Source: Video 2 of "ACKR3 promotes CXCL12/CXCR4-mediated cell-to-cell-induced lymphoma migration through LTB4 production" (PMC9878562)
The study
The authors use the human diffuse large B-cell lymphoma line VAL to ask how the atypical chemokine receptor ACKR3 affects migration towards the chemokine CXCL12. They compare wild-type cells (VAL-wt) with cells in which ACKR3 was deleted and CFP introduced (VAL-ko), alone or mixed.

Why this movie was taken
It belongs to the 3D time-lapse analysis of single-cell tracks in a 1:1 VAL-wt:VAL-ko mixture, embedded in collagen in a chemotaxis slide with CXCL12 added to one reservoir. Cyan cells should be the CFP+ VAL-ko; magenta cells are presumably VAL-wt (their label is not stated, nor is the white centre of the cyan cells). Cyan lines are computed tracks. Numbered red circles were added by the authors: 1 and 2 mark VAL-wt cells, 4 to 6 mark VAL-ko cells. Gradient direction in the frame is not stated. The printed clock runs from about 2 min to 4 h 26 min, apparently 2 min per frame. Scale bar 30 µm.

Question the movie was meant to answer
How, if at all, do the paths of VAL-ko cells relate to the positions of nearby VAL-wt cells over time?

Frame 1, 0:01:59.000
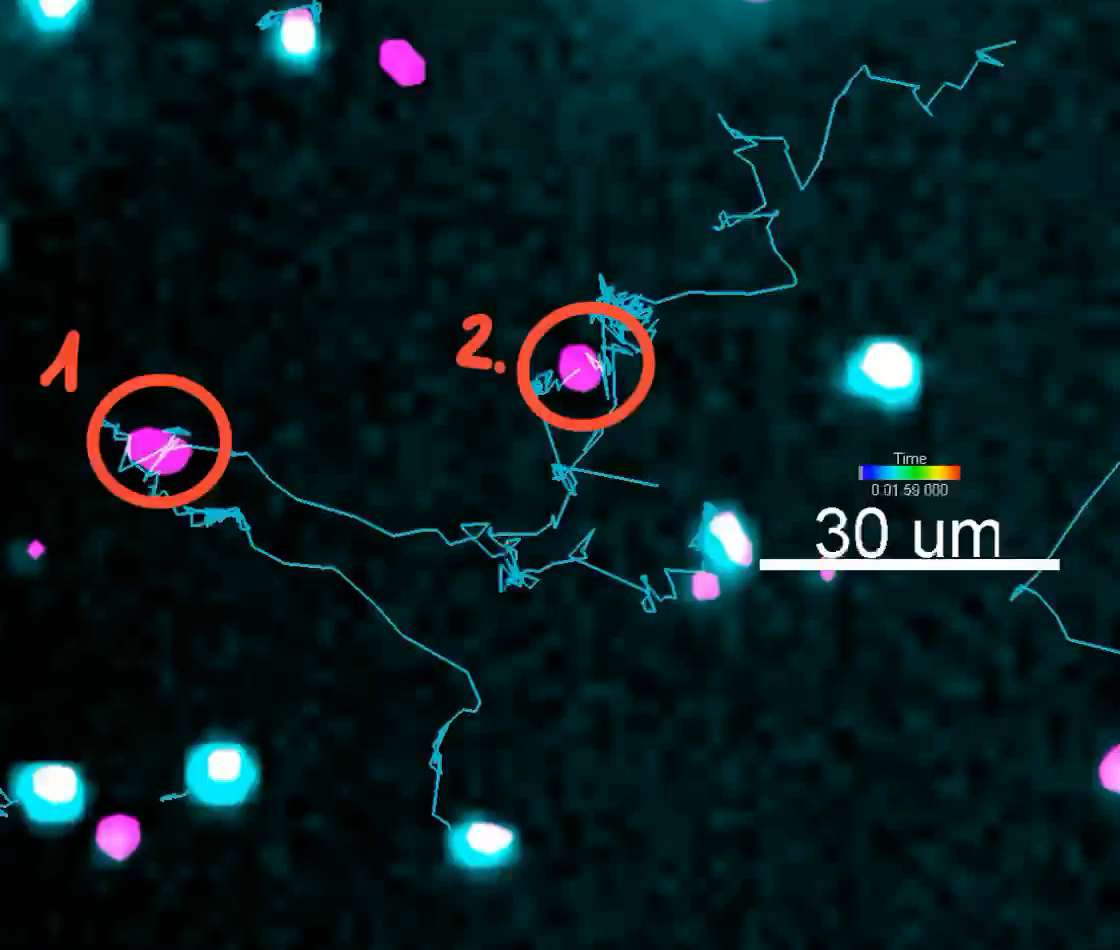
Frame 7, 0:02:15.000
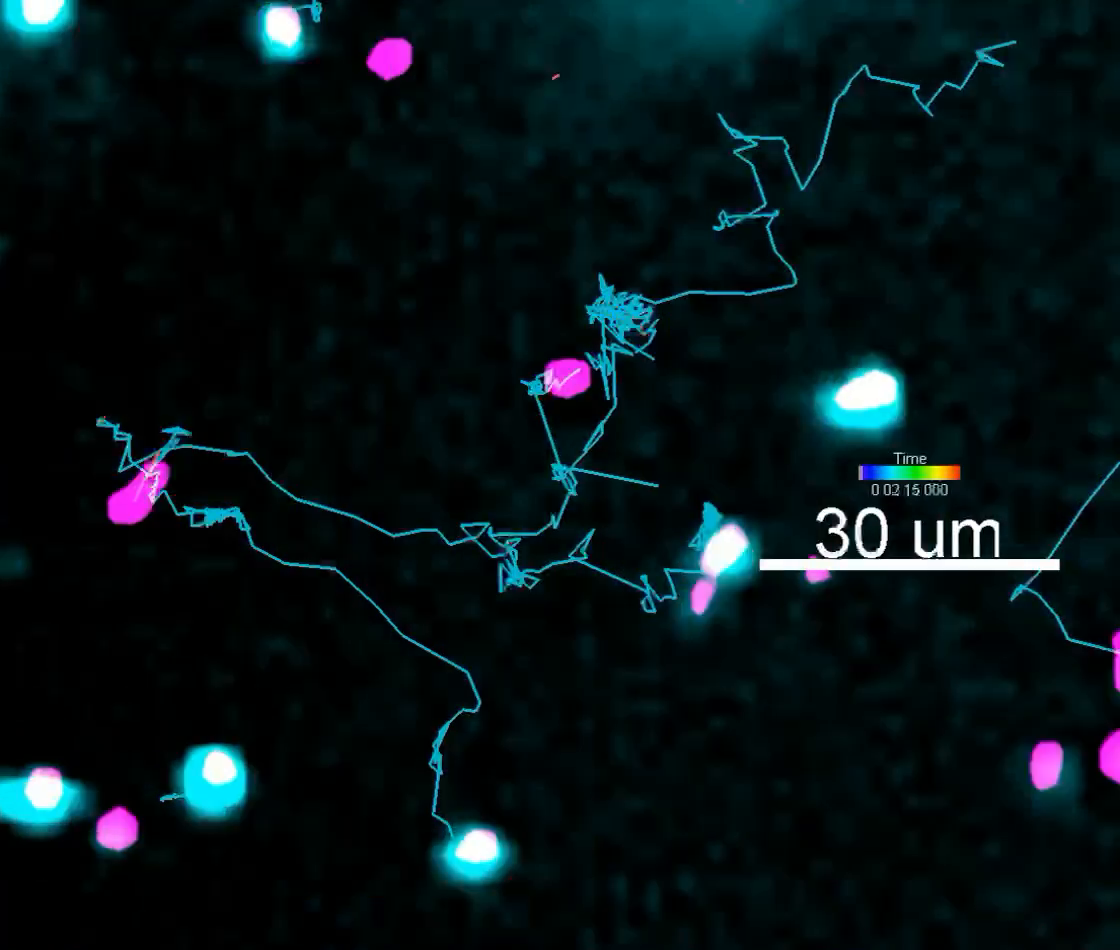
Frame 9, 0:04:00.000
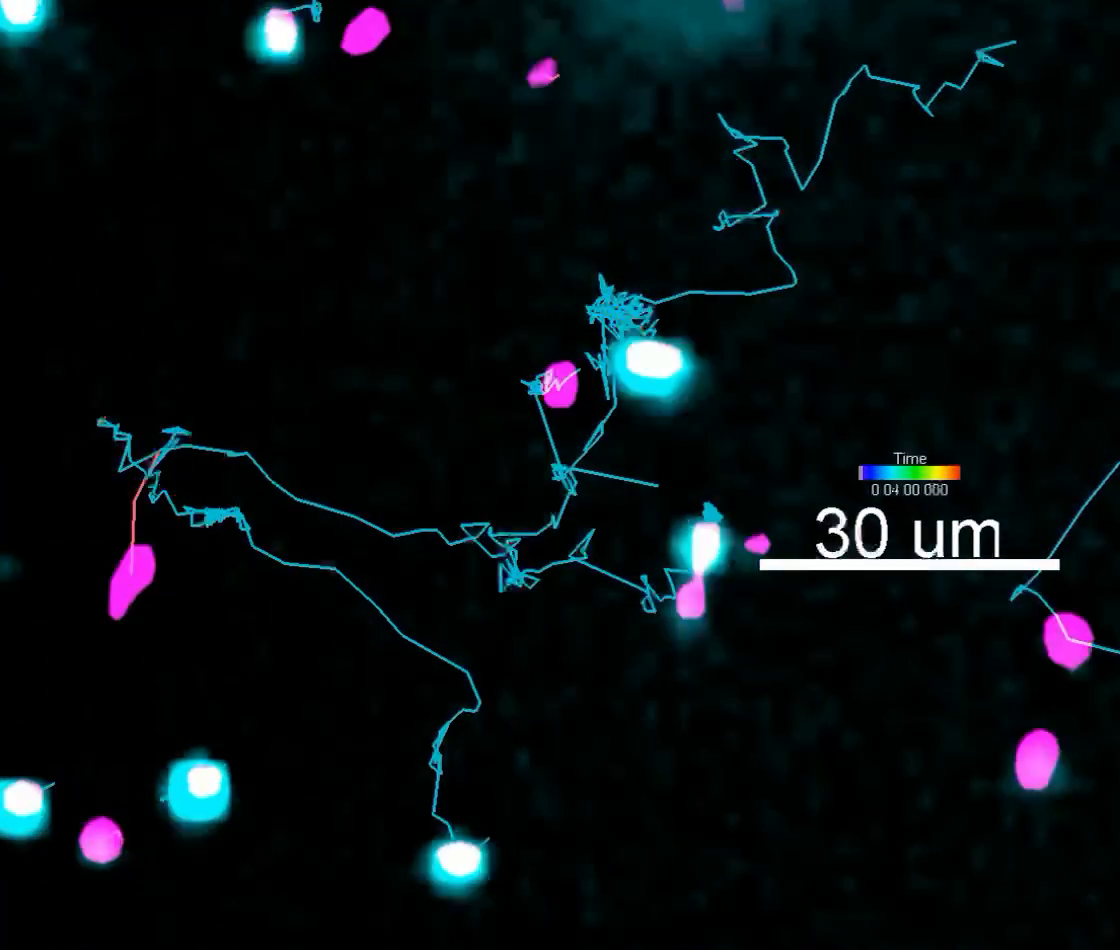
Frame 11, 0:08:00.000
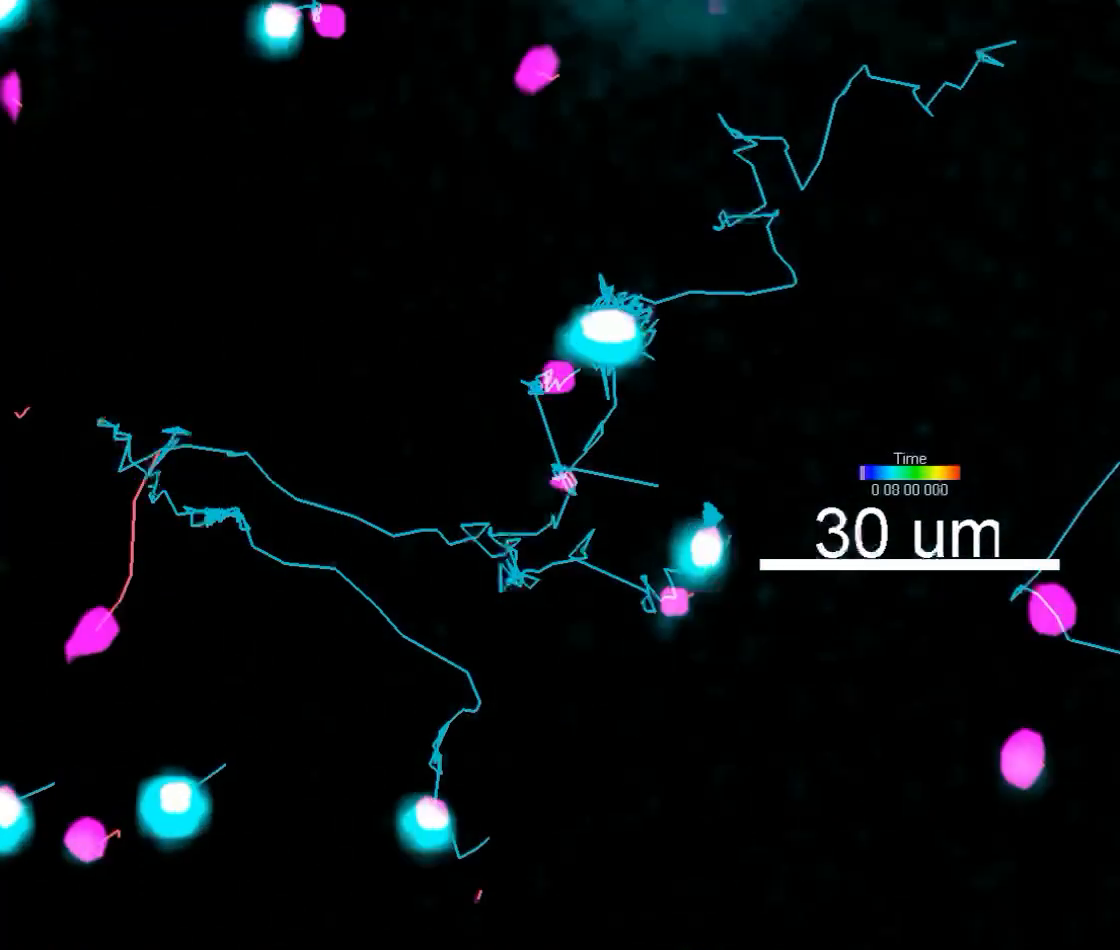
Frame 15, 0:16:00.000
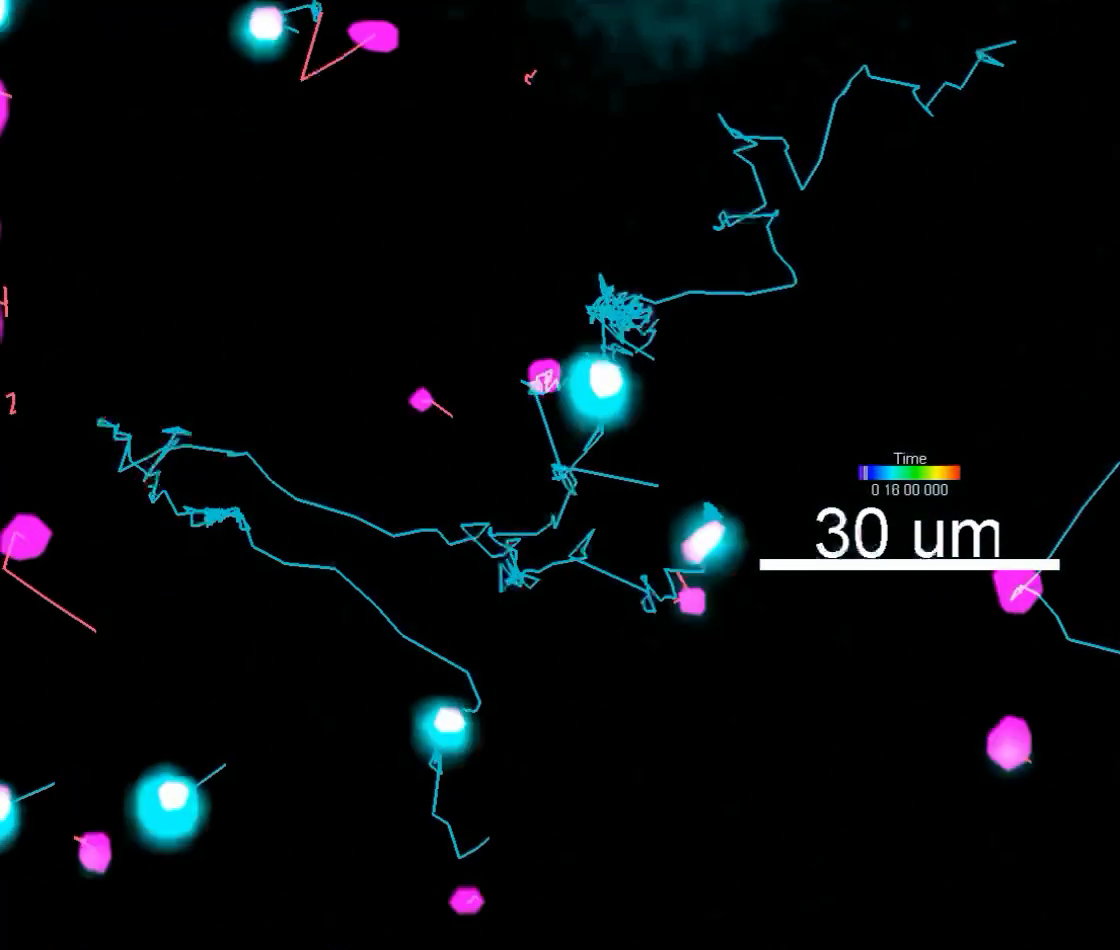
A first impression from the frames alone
After drift correction, VAL-ko 5's outer loop turns near the spot VAL-wt cell 1 left more than 3 h earlier. Seen: cell 1 leaves in the first minutes. Nearly immobile cells later lie about 5-6 µm further left and 1-3 µm lower than at the start. Moving cell 1's starting point by that amount puts it within about 4-5 µm of VAL-ko 5 around 3:42-3:58, when VAL-ko 5 turns back. VAL-ko 4 parks roughly 10-12 µm away. Inference: a deposited cue, an opened collagen channel or a matrix pocket could persist at a vacated site. This is only one site, chosen by the authors, so coincidence is a serious alternative.

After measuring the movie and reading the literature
Late lymphoma cell turning near a vacated site
One lymphoma cell lacking ACKR3 turns back within a few micrometres of where a normal cell sat more than three hours earlier, but the authors chose and reported this example, and the movies cannot show whether the vacated spot attracted it or the overlap is chance.

Depth, deposited cues, collagen and gradient direction cannot be read from these movies, and the finding is one cell at one site. The proximity is real; its cause is untested. The authors circled this example to make the same point.

Seen: cell 1, a VAL-wt cell, leaves at once and exits the field about frame 13; a pause is never shown. Near-stationary cells shift left by about 4-6 µm, mostly early and not uniformly. VAL-ko 5 reverses once, at frames 122-125. Through that loop it averages 5.2 µm from cell 1's start without correction and 3.0-6.0 µm with it; closer passes come earlier. Correction does not create the match.

Chance: for this named pair, only 0.5-1.3% of random points would lie as close, which counts against coincidence. Allowing any place where the three ko cells stayed, 6-12% would, and about 22% lie within 4.5 µm of their paths. With several vacated sites and a chosen example, one match is ordinary. Of 12 automatic pause-and-leave sites here, one was later visited by a ko, below the 22% random rate; Videos 1 and 3 give 3/14 and 2/15, slightly above their 17% and 6%. A past-versus-future test, which detects planted followers, is negative here, modestly positive in Video 1 and mixed in Video 3. None of these covers cell 1's own lag. Among about four early wt sites clearly vacated, only cell 1's was visited.

Nearer events exist. A wt cell passed 4.3 µm from the turning zone at frame 35, after cell 1 left. VAL-ko 4, parked 6-15 µm away, is rejoined by VAL-ko 5 at the end. A wt cell met VAL-ko 5 just before its leftward run. I first favoured that contact as the trigger, but across three movies only one of seven scoreable encounters was followed by a displacement above 10 µm, and movement rose in three of seven. I no longer do. A shared gradient or matrix path is also possible.

The paper states that ko cells often go to spots a wt cell paused at and left, citing these movies, and proposes microgradients or a released stimulus, later LTB4. Vesicle-borne LTB4 and vesicle-rich trails are known in other cells. New here is only a distance and a lag for one cell. Blind scoring of all vacated sites in 3D, with BLT1 blockade, would settle it.

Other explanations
1. Persistent cue at the vacated site (LTB4, vesicles, CXCL12 microgradient), about 12%. For: two ko cells end in this corner; Video_1 mobile ko cells have more moving-wt detections within 5 µm in the past 30-180 min (1.60; random 0.55) than the future window (0.80; random 0.65), 3-4 cells; Video_3, one ko, past fraction 0.67 against 0.23 random, but mean equal to random (1.45 v 1.43) and future also raised (0.34 v 0.12). Against: main movie 0.01 past against 0.95 random, while a planted follower gives 8.17. The window ends at 180 min, so it misses cell 1's lag.

2. Shared CXCL12 gradient or collagen geometry, about 15%. Fig. 4A draws CXCL12 from the left; crop orientation is not stated. Untested.

3. Attraction to, or return to, VAL-ko 4, about 10%. For: centres 6-15 µm apart through the loop; merged in segmentation at frames 137-144. Against: the reversal is at the farthest point. One pair only.

4. Recent wt cells, about 3%. A moving wt is 4.3 µm from the turning zone at frame 35, about 48 min, more recent than cell 1. Another meets ko 5 at frames 87-97 before its leftward run (25.0 µm in the 10 frames after, against 3.9 before). But over three movies only 1 of 7 scoreable encounters was followed by >10 µm (baseline 6%), and displacement rose in 3 of 7: contact as trigger is not supported beyond this one event.

5. Different depth planes: not testable; would void any site claim.

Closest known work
PMC9878562 (opened; source, nearest): same cells, movie and claim that ko cells go to vacated wt spots. Left as new: only a drift-corrected distance for one cell and its lag.

PMC8262914 (opened, matching passages): LTB4 in exosomes released by chemotactic neutrophils, vesicles at the trailing edge; same proposed relay, different cell, no return to a vacated site after hours in what I read.

PMC9091308 (opened, matching passages): breast cancer cells leave hyaluronan-coated vesicle-rich trails that followers use; same leader-follower idea, different cell and cue.

PMC5789854 (opened, matching passages): neutrophils converge towards LTB4 sources in mazes; not vacated-site memory.

PMC12716403 (not opened; abstract only): cancer cells make microchannel paths in matrix.

PMC5689594 (not opened; abstract only): ACKR3 in spreading of diffuse large B cell lymphoma.

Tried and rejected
Drift correction as the key step: rejected, uncorrected distances are as small. Wt contact as the trigger of ko runs: tested, 1 of 7 encounters followed by >10 µm, displacement up in 3 of 7; dropped as an explanation. Past-versus-future overlap with planted followers: main movie negative, Video_1 modestly positive, Video_3 mixed. Vacated sites against random: main below random, Videos 1 and 3 slightly above, small n.

Limits: ko and wt are split by cyan halo, which can misclassify dim ko cells, especially in Video_3; linking can swap or merge cells; frames are autocorrelated; random points include places cells may not reach; automatic sites start at frame 9 in the main movie. Wt 1 after frame 13 and right ko after frame 115 jump identity.

